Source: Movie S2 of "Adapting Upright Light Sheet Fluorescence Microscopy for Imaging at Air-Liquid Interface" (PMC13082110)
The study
The authors build a device that holds a pocket of air inside the medium bath of an upright lattice light sheet microscope, and try it on living samples that need an air-liquid interface: mouse salivary glands, human epidermal cultures and adult fly brains.

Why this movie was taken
It is a two-colour test on an embryonic mouse submandibular salivary gland, whose epithelium branches as it develops. Wild-type CD-1 embryos received lentivirus in the amniotic cavity at E10; glands were dissected at E13 and held between two gas-permeable membranes at 37°C, 5% CO2. Magenta is Keratin14-mStayGold (keratin intermediate filaments); cyan is NLS-mScarlet-I3 (nuclei). There is one panel, a 3D rendering of the branching epithelium inside a box, deconvolved and taken with adaptive optics. Volumes are 62.2 s apart, 125 time points, about 2 h 8 min; the clock reads h:min:s. Scale bar 20 µm.

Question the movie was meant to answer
How do individual epithelial cells behave in the branching gland over time, and how are their keratin and nuclei arranged as they do so?

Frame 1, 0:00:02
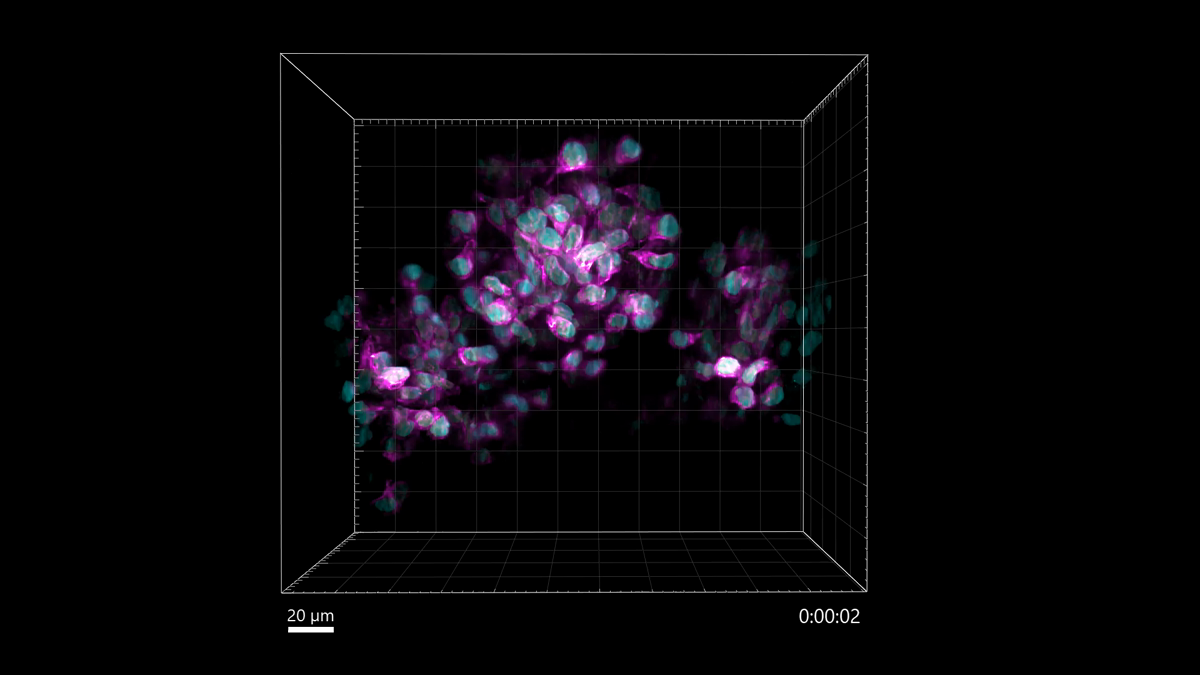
The epithelium of an embryonic submandibular gland grows as rounded end buds joined by ducts and enclosed by basement membrane and mesenchyme. In other work on this gland, outer bud cells hold strongly to the matrix and weakly to each other. They move rapidly, dip inward to divide and return to the surface, and this expansion of the surface sheet folds the bud and forms clefts. Keratin 14, normally paired with keratin 5, builds flexible filaments that brace basal epithelial cells and link to their adhesions. The movie asks how that network and the nucleus behave as cells shift and divide.

The gland now shows three cell clusters, probably separate buds or lobes, the central one nearly 100 µm across. Most cells appear to be in interphase, with smooth oval nuclei full of NLS reporter and caged by keratin. In several cells the keratin is drawn to one side as a tapered process, suggesting polarity or stretch, though one frame cannot show migration. Two cells at the central bud's outer edge have rounder nuclei, perhaps a sign of approaching division. Brightness varies between neighbours, as expected from mosaic lentiviral delivery, so dark gaps probably contain unlabelled cells, and signal strength need not reflect native keratin levels.

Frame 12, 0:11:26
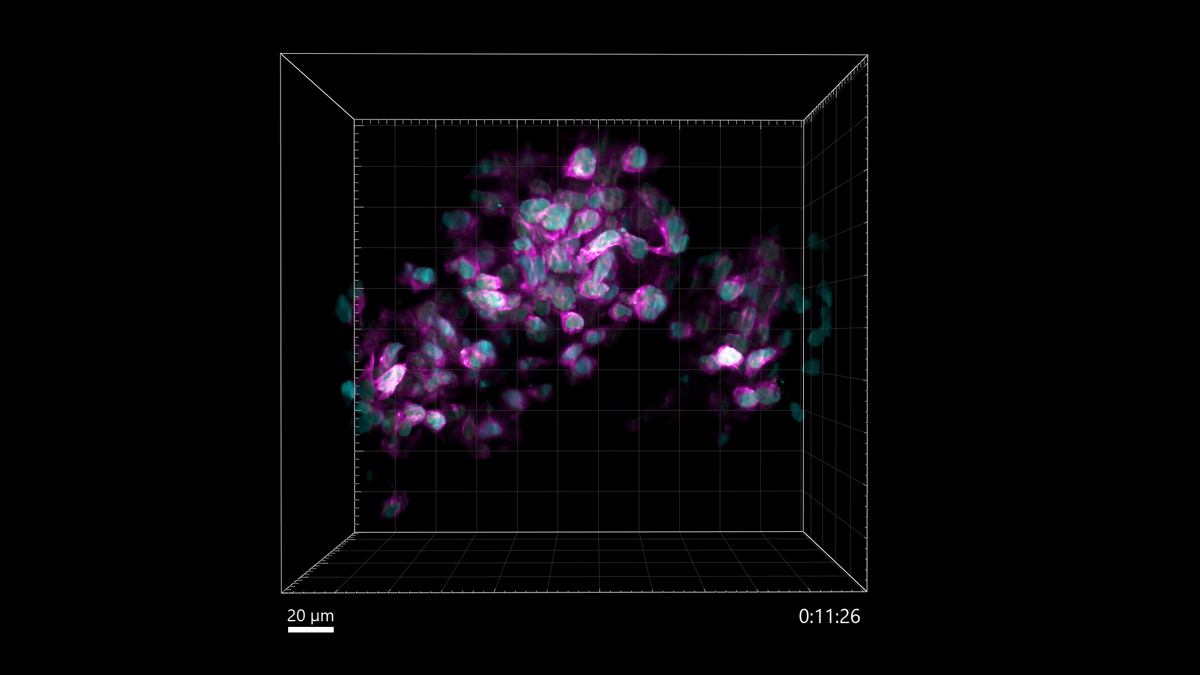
Cells in the central bud are exchanging neighbours within minutes while the bud keeps its overall form, which supports the picture of a motile epithelium inside a stable organ outline. Near the bud's middle, one nucleus appears to slide several micrometres outward past a strongly labelled, elongated cell, narrowing on the way and rounding again, as if squeezed between neighbours. At the outer edge, another nucleus moves along the rim while its keratin stays drawn out toward the interior. The topmost cell loses its tapered keratin process. Both are consistent with a trailing end being stretched and then retracted, probably by actomyosin, with keratin following passively and resisting the strain, though neither actin nor adhesions are labelled.

The two round nuclei flagged earlier still retain their NLS reporter, so neither has visibly entered mitosis. A larger cell low on the bud's flank now looks rounded inside a keratin shell; this could be premitotic rounding or overlapping cells separating in view.

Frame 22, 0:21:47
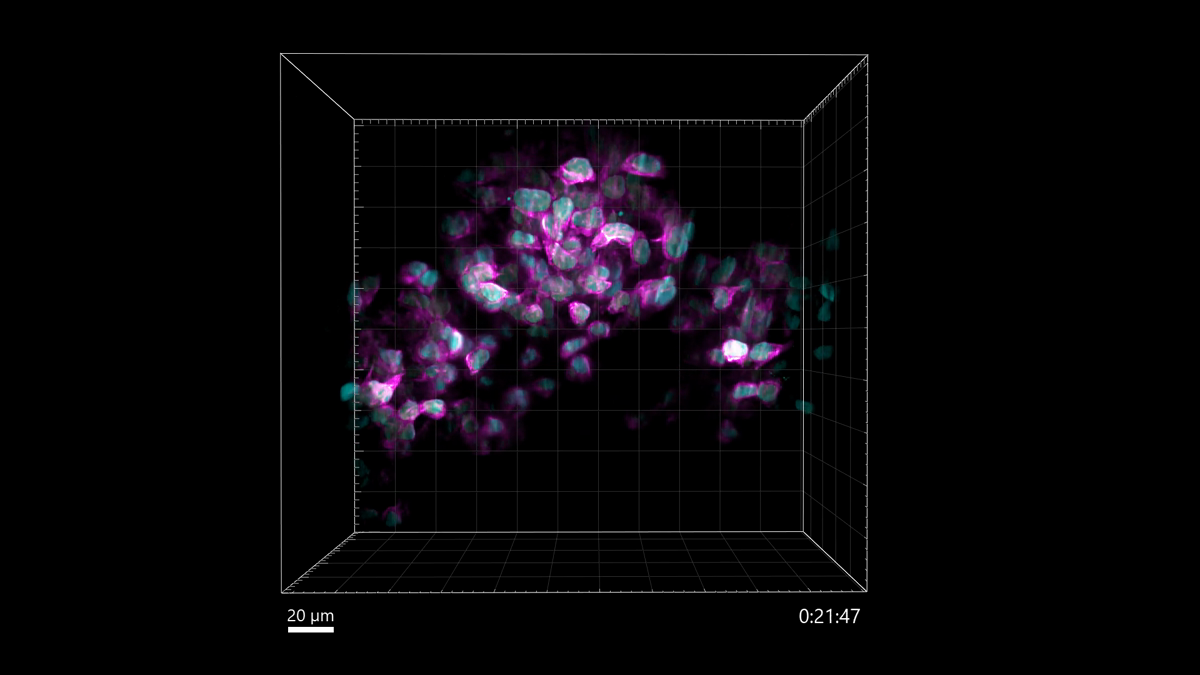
The central bud's cells keep rearranging by changing shape and sliding past each other, and none visibly divides. Two overlapping nuclei in the upper interior separate: one shifts outward, while its neighbour narrows and lengthens as keratin becomes prominent below it. The strongly labelled elongated cell beside them bends and shortens as it moves. Such reshaping probably reflects actomyosin and crowding forces, with the keratin cage deforming along with the nucleus.

The large flank cell I flagged as possibly premitotic instead elongates from about 0:16, with its nucleus toward the outer side and keratin on the inner side, so the rounding was transient or an effect of overlap. The two round nuclei at the outer edge also flatten along the bud surface, weakening the idea that they were nearing division. At the rim, the inward keratin strand persists for most of the interval, then largely shortens or fades, consistent with a stretched tether retracting, though it could also have turned out of view.

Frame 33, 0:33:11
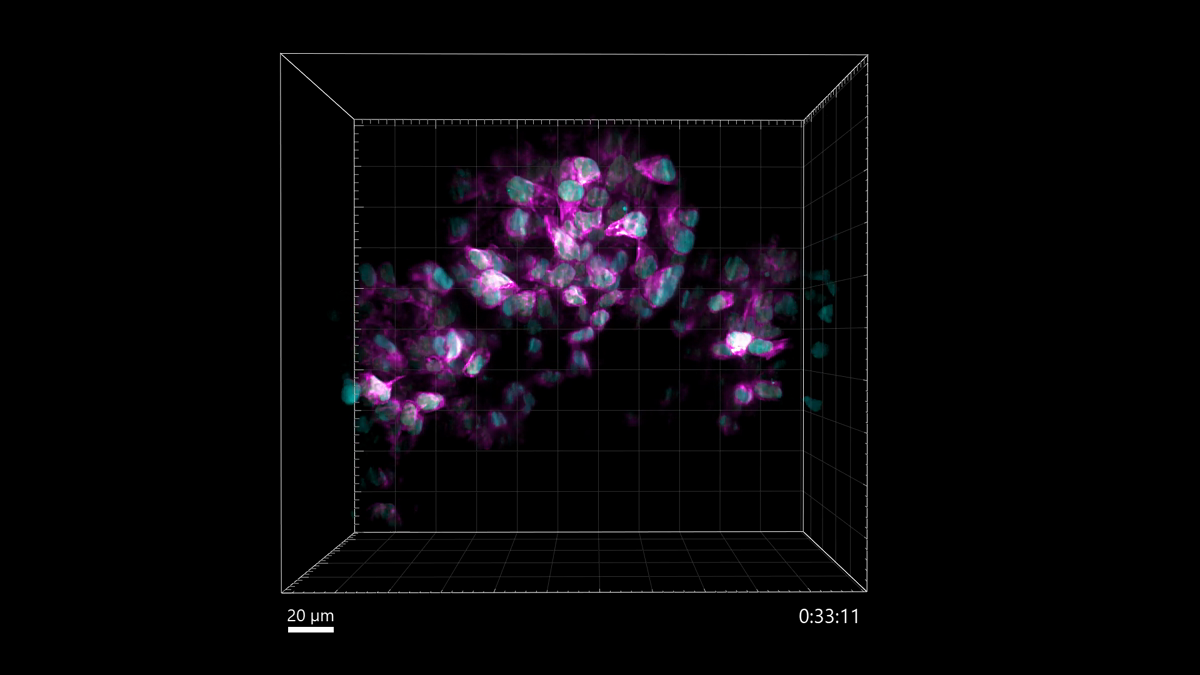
Several central-bud cells now share a polarity: the nucleus lies toward the bud surface and the keratin is drawn out behind it. The clearest is the upper interior cell, whose nucleus rounds up and shifts outward by roughly 7 µm while a keratin stalk beneath it broadens. The stalk probably spans a cell body still attached deeper in the bud, as in a cell moving toward the surface sheet, but a fixed cell whose nucleus is pushed outward would look similar.

The strongly labelled elongated cell's nucleus also moves to its outer end, leaving a tapered keratin tail inward. From about 0:24 it shows a second keratin process curving around a neighbouring nucleus, which thins to a strand by 0:33, consistent with a brief extension or stretched contact being withdrawn. On the opposite flank, two overlapping cells separate and the lower one tapers inward.

At the rim, two nuclei become distinct where one elongated profile stood. With no visible loss of nuclear reporter or mitotic rounding, overlapping neighbours separating is likelier than division.

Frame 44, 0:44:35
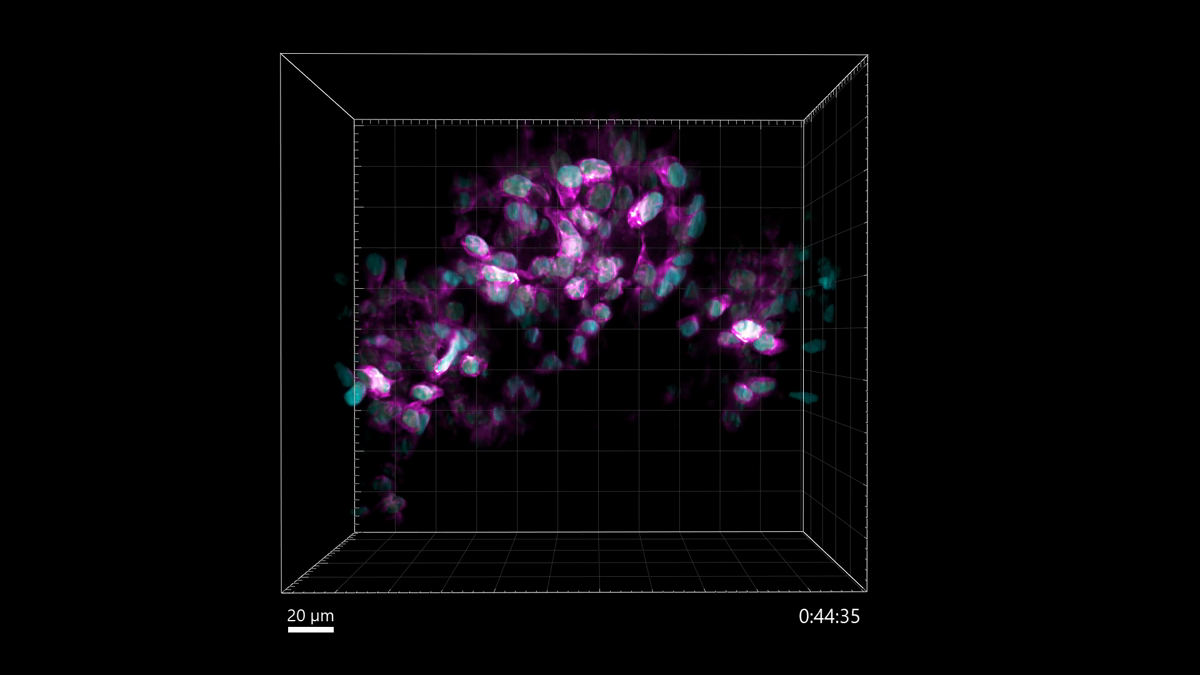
Several central-bud cells draw in their trailing ends as their nuclei move outward, which strengthens the case for real cell movement. The strongly labelled elongated cell's nucleus shifts about 7 µm outward, roughly 2 µm of it shared with the whole bud; its inward keratin tail first broadens into a wedge, then shortens until, by 0:42, the cell is a compact oval. The topmost cell's inward taper shortens too. Keratin probably collapses toward the nucleus as actomyosin pulls in the rear. The upper interior nucleus also reaches its neighbour's level at the bud surface, with its stalk gathered into a short cone, while that neighbour flattens along the surface.

The thin strand I described as a withdrawing process persists and widens into the keratin cap of the cell below, so it more likely belongs to that cell. It may be a contact stretched as the upper cell leaves.

Along the rim, the long profile resolves into two nuclei without visible mitotic rounding or loss of nuclear reporter, again favouring overlapping neighbours. In the adjacent cluster, a curved nucleus straightens into a narrow rod, probably squeezed by crowding.

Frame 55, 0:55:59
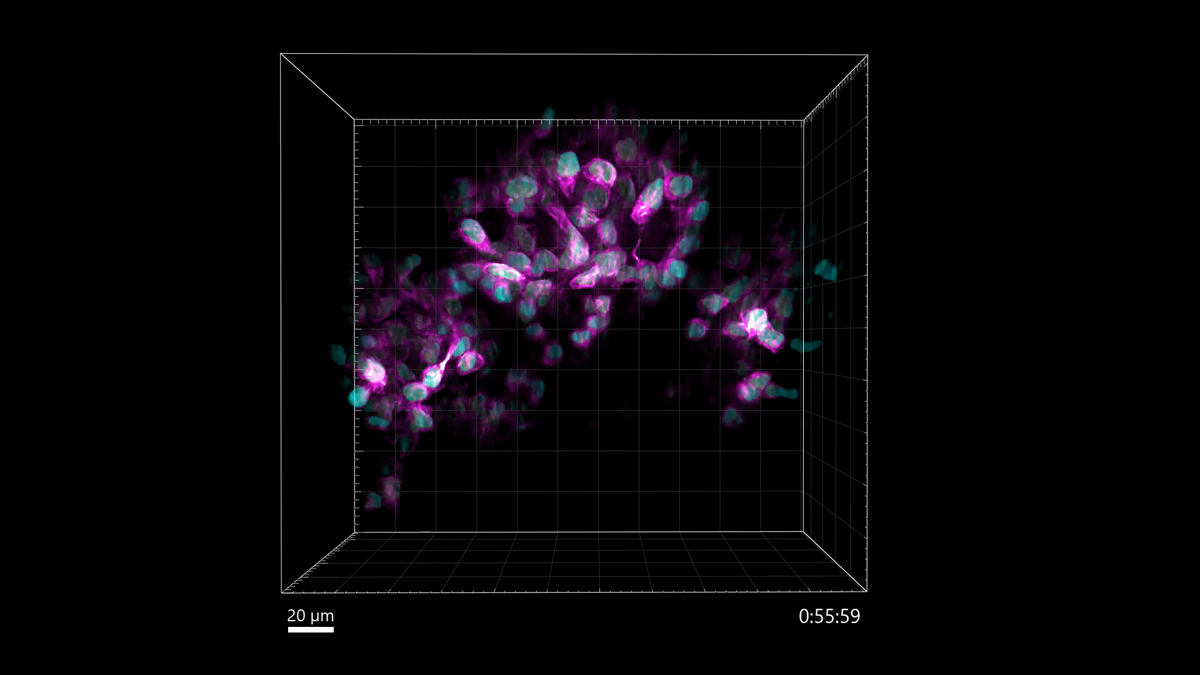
Movement in the central bud looks like repeated stretching and shortening. The strongly labelled cell that had become a compact oval lengthens again, with keratin gathered at its inner end. The strand beneath it shortens, kinks from about 0:51 and ends as a curved hook still rooted in the cell below. That slackening suggests lost tension, probably because a contact let go, and supports assigning the strand to the lower cell.

The upper interior nucleus shifts another 5 µm or so outward, keeping its keratin cone behind it. In the middle of the bud, another cell's nucleus instead settles inward while its keratin process toward the surface stays long, so movement is not all outward. A rounded inner cell beside it flattens into a tilted spindle without dividing.

In the adjacent cluster, the rod I called one squeezed nucleus draws out into two nuclear bodies joined by a thin, bright waist. It may be one nucleus deformed through a tight gap, or two nuclei separating with stretched keratin between them. No mitotic rounding or reporter loss preceded it, so division is less likely.

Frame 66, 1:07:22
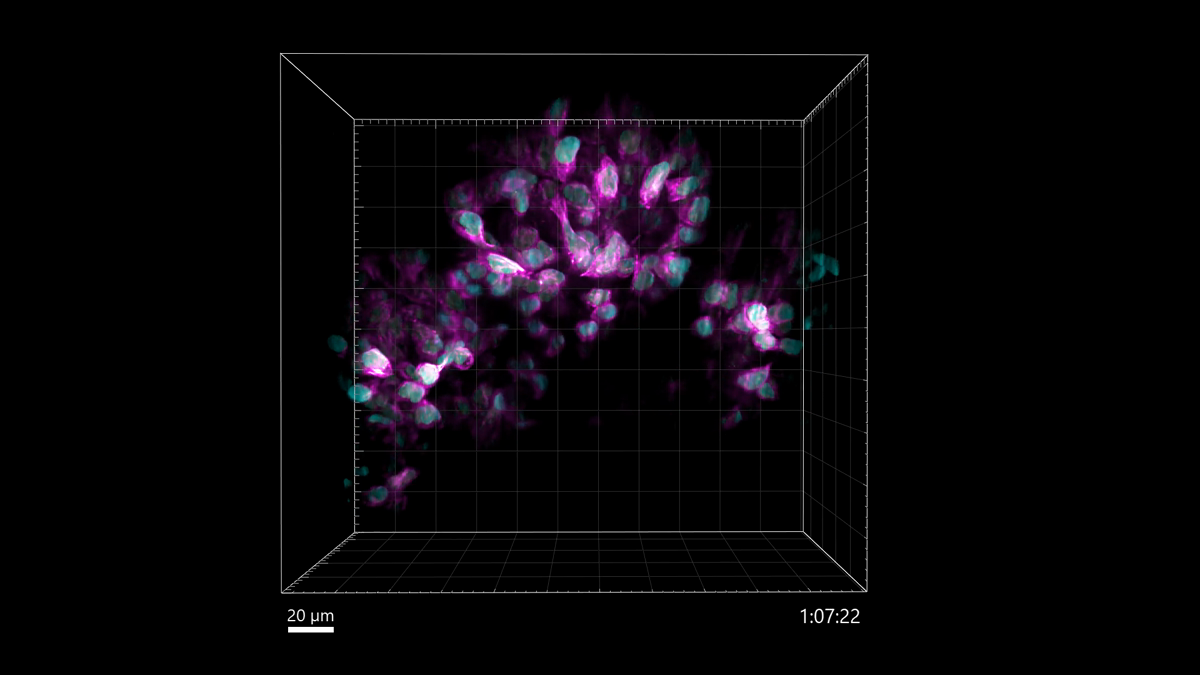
A cell in the central bud's upper interior appears to enter mitosis, the first good candidate so far. Between 0:56 and 0:58 its sharply bounded NLS signal becomes a pale, broad, rounded haze, while the smaller nucleus beneath it stays compact. That abrupt spread fits nuclear envelope breakdown releasing the reporter into the cytoplasm. As it happens, two bright keratin spots appear at the edge of the former nucleus; they merge, stretch into a band by 1:02-1:03, and round up into a patch that is still there at 1:07. The keratin is therefore being gathered toward the cell's centre rather than simply lost, and the band does not mark a cleavage furrow. In mouse blastocysts, keratin 8 also forms reversible granules during division [PMC4355630]. No paired daughter nuclei are visible by 1:07, so completed division is unproven.

Around it, interphase cells keep moving. The strongly labelled elongated cell advances roughly 6-8 µm outward, about 2 µm of it with the whole bud, and the hooked strand below thins and largely disappears, supporting loss of that contact. A rounded cell nearby narrows into a spindle without dispersing its reporter.

In the adjacent cluster, the lower body rounds up and brightens while its link thins and bends, still leaving squeezed nucleus or separating neighbours possible.

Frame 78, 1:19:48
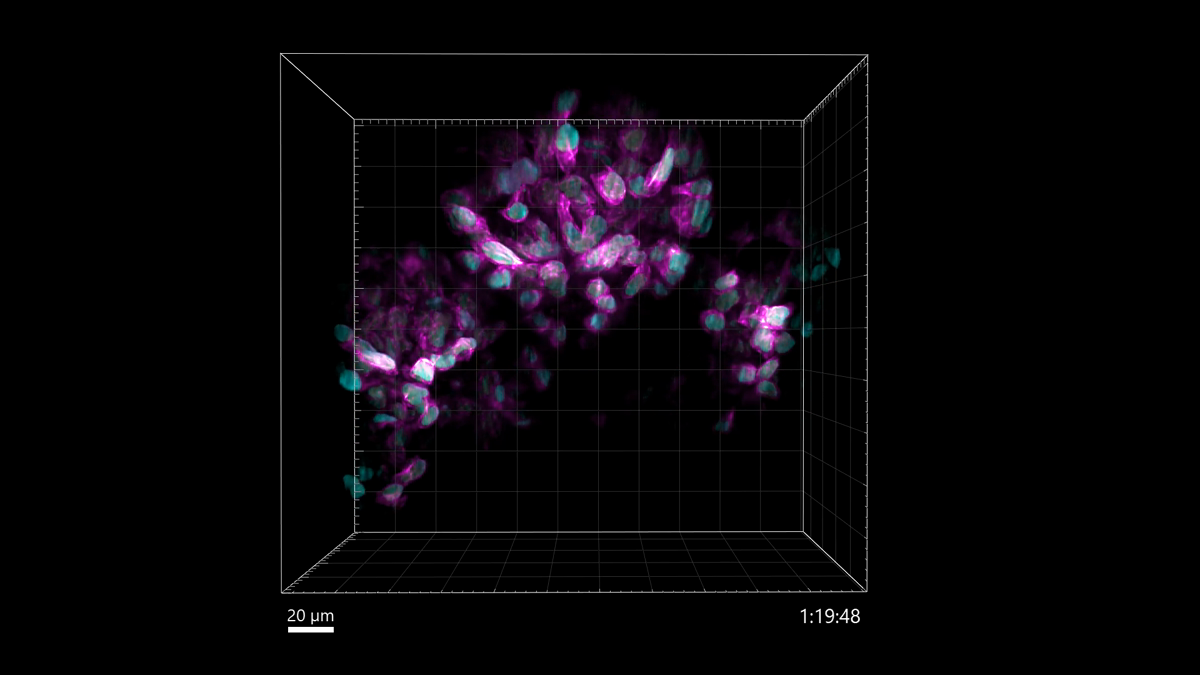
The mitotic candidate in the central bud now looks as though it has divided. Its central keratin patch persists until about 1:15 and then disperses within a few minutes, just before the diffuse NLS haze draws out, from about 1:18, into two pale lobes side by side. Just over 20 minutes after the apparent envelope breakdown, that order fits exit from metaphase, then anaphase and cytokinesis. The lobes are already about 13 µm apart at 1:20, but the reporter is still hazy, so nuclear re-import looks incomplete.

The compact nucleus beneath it settles about 5 µm inward, cupped by keratin that tapers back toward the dividing pair, probably a stretched contact or trailing process. Nearby, a strongly labelled cell also shifts inward relative to the bud and rounds up, trailing keratin toward the surface, while its outer neighbour narrows into a spindle and moves outward. Traffic is therefore two-way.

In the adjacent cluster, the link resolves to include a separate nucleus between the two bodies, so several neighbouring cells now fit better than one squeezed nucleus.

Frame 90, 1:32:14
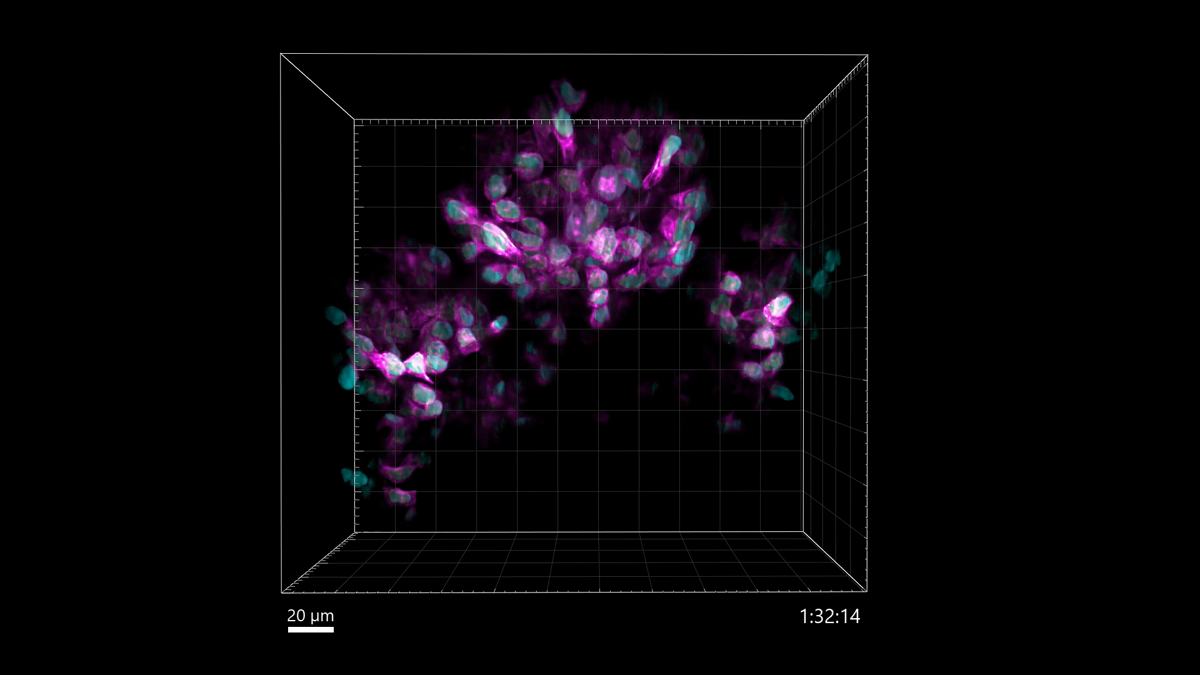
The central bud has completed one division and is starting at least one more. The two pale lobes part from roughly 13 to 19 µm and, by about 1:26-1:28, sharpen into separate oval nuclei whose NLS signal keeps rising, while keratin brightens on their facing sides. This supports finished mitosis, with rebuilt nuclear envelopes re-importing the reporter. The nucleus beneath them lengthens as its keratin link toward the pair fades.

The strongly labelled cell that had shifted inward and rounded still has a distinct nucleus, outlined by keratin, at 1:25, but is a sphere with diffuse NLS signal by 1:26, probably after nuclear envelope breakdown. Moving inward before mitosis would fit the behaviour known in this gland, though the movement is judged from a projection. Its keratin cage thins while one or two spots grow into a central patch. The keratin may be collapsing into aggregates, or the label may gather near chromosomes. The first divider's spots, band and patch may therefore have been the same mitotic rearrangement. A mid-bud cell loses its nuclear outline and turns hazy with similar spots between about 1:28 and 1:30, a tentative third mitosis.

Nearby, the spindle-shaped cell's nucleus advances outward, leaving a keratin tail.

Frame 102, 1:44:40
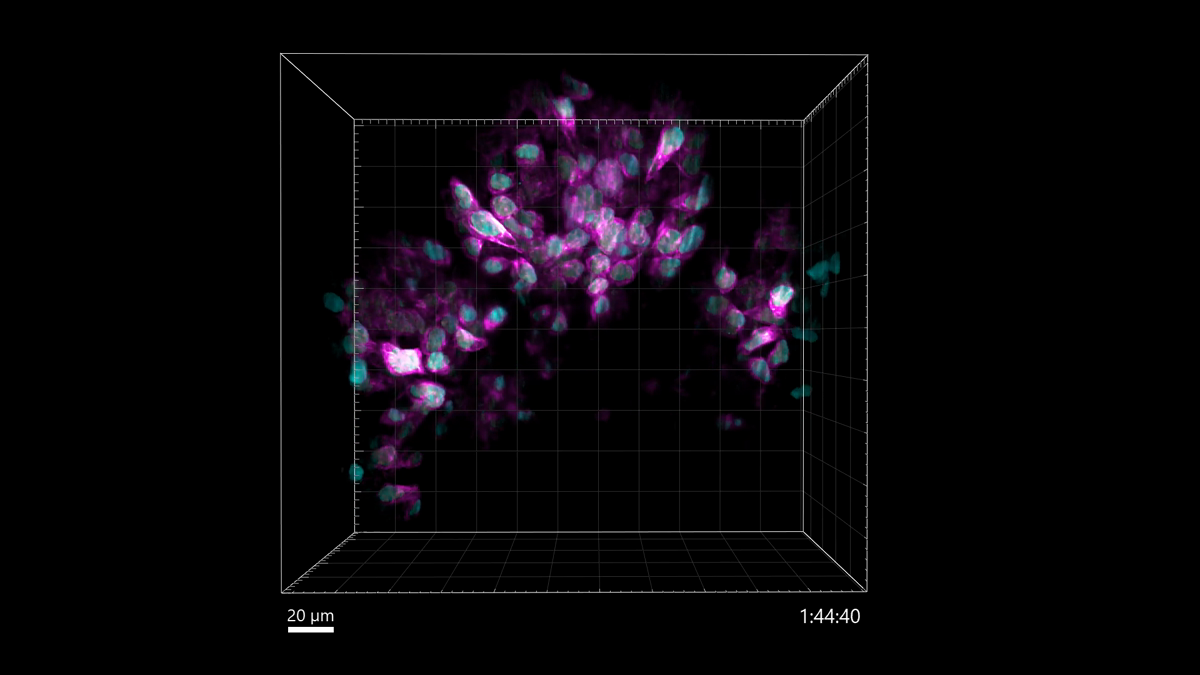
The central bud's two later mitotic candidates reorganise their keratin, but neither has visibly split. In the rounded upper cell, the central keratin-channel patch becomes ring-like at 1:34, turns compact and irregular by 1:38, then disperses between about 1:40 and 1:42, leaving an oval with evenly hazy reporters. The mid-bud candidate forms a clear ring of its own from 1:34; it is opening into two arcs by 1:42 but has not dispersed. The rings probably show keratin regrouping around the spindle or chromosomes, though neither is labelled. In the first divider the keratin patch also dispersed before daughters appeared, so anaphase may be next for the upper cell, with the mid-bud cell a step behind. The first divider's presumed daughters stay apart while their nuclei become compact and NLS-rich, as re-import would predict.

On the flank, the strongly labelled cell draws out a thin inward keratin tail, and its outer neighbour tapers toward the bud surface. Both suggest stretching during movement. In the adjacent cluster, two bright bodies converge into one block by about 1:38, probably through packing or overlap rather than fusion.

